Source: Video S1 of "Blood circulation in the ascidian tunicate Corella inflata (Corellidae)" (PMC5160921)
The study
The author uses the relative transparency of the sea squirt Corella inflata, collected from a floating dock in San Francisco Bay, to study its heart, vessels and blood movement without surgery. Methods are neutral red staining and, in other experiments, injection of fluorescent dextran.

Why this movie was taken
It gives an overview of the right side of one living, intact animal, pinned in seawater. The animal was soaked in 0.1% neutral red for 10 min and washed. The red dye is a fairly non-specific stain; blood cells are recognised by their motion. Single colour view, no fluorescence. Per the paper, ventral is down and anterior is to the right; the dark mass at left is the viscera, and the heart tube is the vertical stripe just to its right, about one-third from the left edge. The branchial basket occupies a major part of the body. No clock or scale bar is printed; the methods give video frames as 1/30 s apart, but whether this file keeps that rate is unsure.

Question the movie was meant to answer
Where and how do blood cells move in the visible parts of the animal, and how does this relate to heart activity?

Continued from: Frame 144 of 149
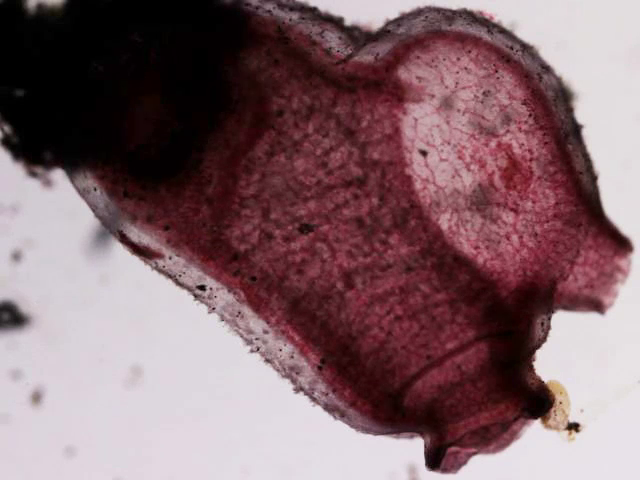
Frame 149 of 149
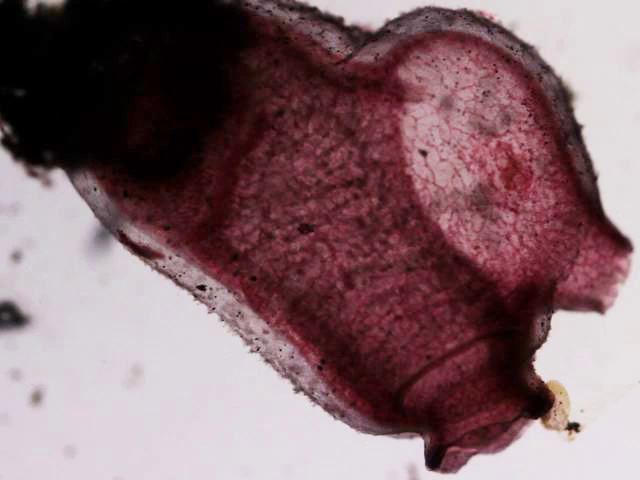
The heart ends its fourth squeeze at the ventral end while a fifth starts at the visceral end. The ventral stretch darkens as the contraction leaves and the tube there refills, meeting the body margin. The dorsal stretch narrows, and a paler strip opens between it and the viscera as the new wave begins. The basket's pigment spot stays fixed, so the tube is changing rather than the whole body. The same stage returns on average every 37 frames.

Blood cells in the dorsal chamber's wall slow toward their minimum, as at each earlier change from one wave to the next.

Across the movie, four squeezes reach the ventral end, all from the visceral end. Each is followed through the body: flow along the ventral margin runs anteriorly, mid-body movement runs from ventral to dorsal, and blood in the dorsal chamber's wall runs toward the dorsal and posterior side, with speed rising and falling at the heart's rhythm. The recording ends without a reversal. Whether the mid-body movement lies in basket bars or the overlying body wall would need higher magnification.

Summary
*Corella*'s heart squeezes repeatedly from its visceral end toward its ventral end, and blood throughout the visible body moves in step. The contraction shows as a pale, emptied stretch travelling between dense, blood-filled parts of the tube. It is in the dorsal third at frame 1, mid-tube at frame 13, and leaves the ventral end by about frame 35. The tube refills from the visceral side behind it. Further waves leave ventrally around frames 73, 110 and 147, and a fifth starts at about frame 141. Each wave takes roughly 33 frames to cross and the beat repeats every 37 frames, or about 1.2 s if frames are 1/30 s apart. A new wave starts dorsally just before the old one leaves. The direction does not reverse. Siphons and body outline keep their form, so the heart is the only visible pump; a tiny shake of the whole field around frames 39–50 is not physiological.

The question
The movie answers this well. Stained clumps, probably blood cells, slide along the channels of the dorsal chamber's wall throughout, toward the dorsal and posterior side. Mid-body movement runs from ventral to dorsal, probably in the basket's bars, and movement along the ventral margin runs anteriorly from the heart. Together these suggest a circuit from heart to ventral vessel, basket and body wall, and back toward the viscera, although the links between the parts are inferred.

Flow is tied to the beat. Wall cells move fastest while the squeeze crosses the ventral half of the tube (around frames 22, 60, 97 and 133). They slow to about a third of that as it leaves the ventral end and the next begins (around frames 36, 76, 112 and 149), without stopping or reversing. Mid-body flow dips at the same stage. The ventral margin just anterior to the heart darkens as each squeeze nears mid-tube (around frames 13, 52, 90 and 124) and pales as it runs out.

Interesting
First, distant flow keeps going between strokes. I am confident of this in the dorsal chamber's wall; elastic recoil of the vessels and overlap of successive waves are guesses at the cause. Pressure recording in the ventral vessel, with brief heart arrest, would show how fast flow decays without a stroke.

Second, the heart keeps one direction and a nearly constant interval for four complete waves, suggesting that one pacemaking end dominates. I am confident of the direction, moderately of the pacemaker. Ascidian hearts can reverse (PMC5023151), so a longer recording should show whether the body-wall and basket flows reverse too. Local cooling of each end would identify the driver.

Third, the ventral margin swells and thins at the beat's rhythm, slightly later farther forward, which fits a blood pulse in the ventral vessel better than tugging by the heart. I hold this with moderate confidence, and likewise that the mid-body movement is in the basket bars; its beat-linked speed argues against drifting mucus, but overlying body wall could contribute. Fluorescent dextran in the blood, imaged at higher magnification and several depths, would separate these.

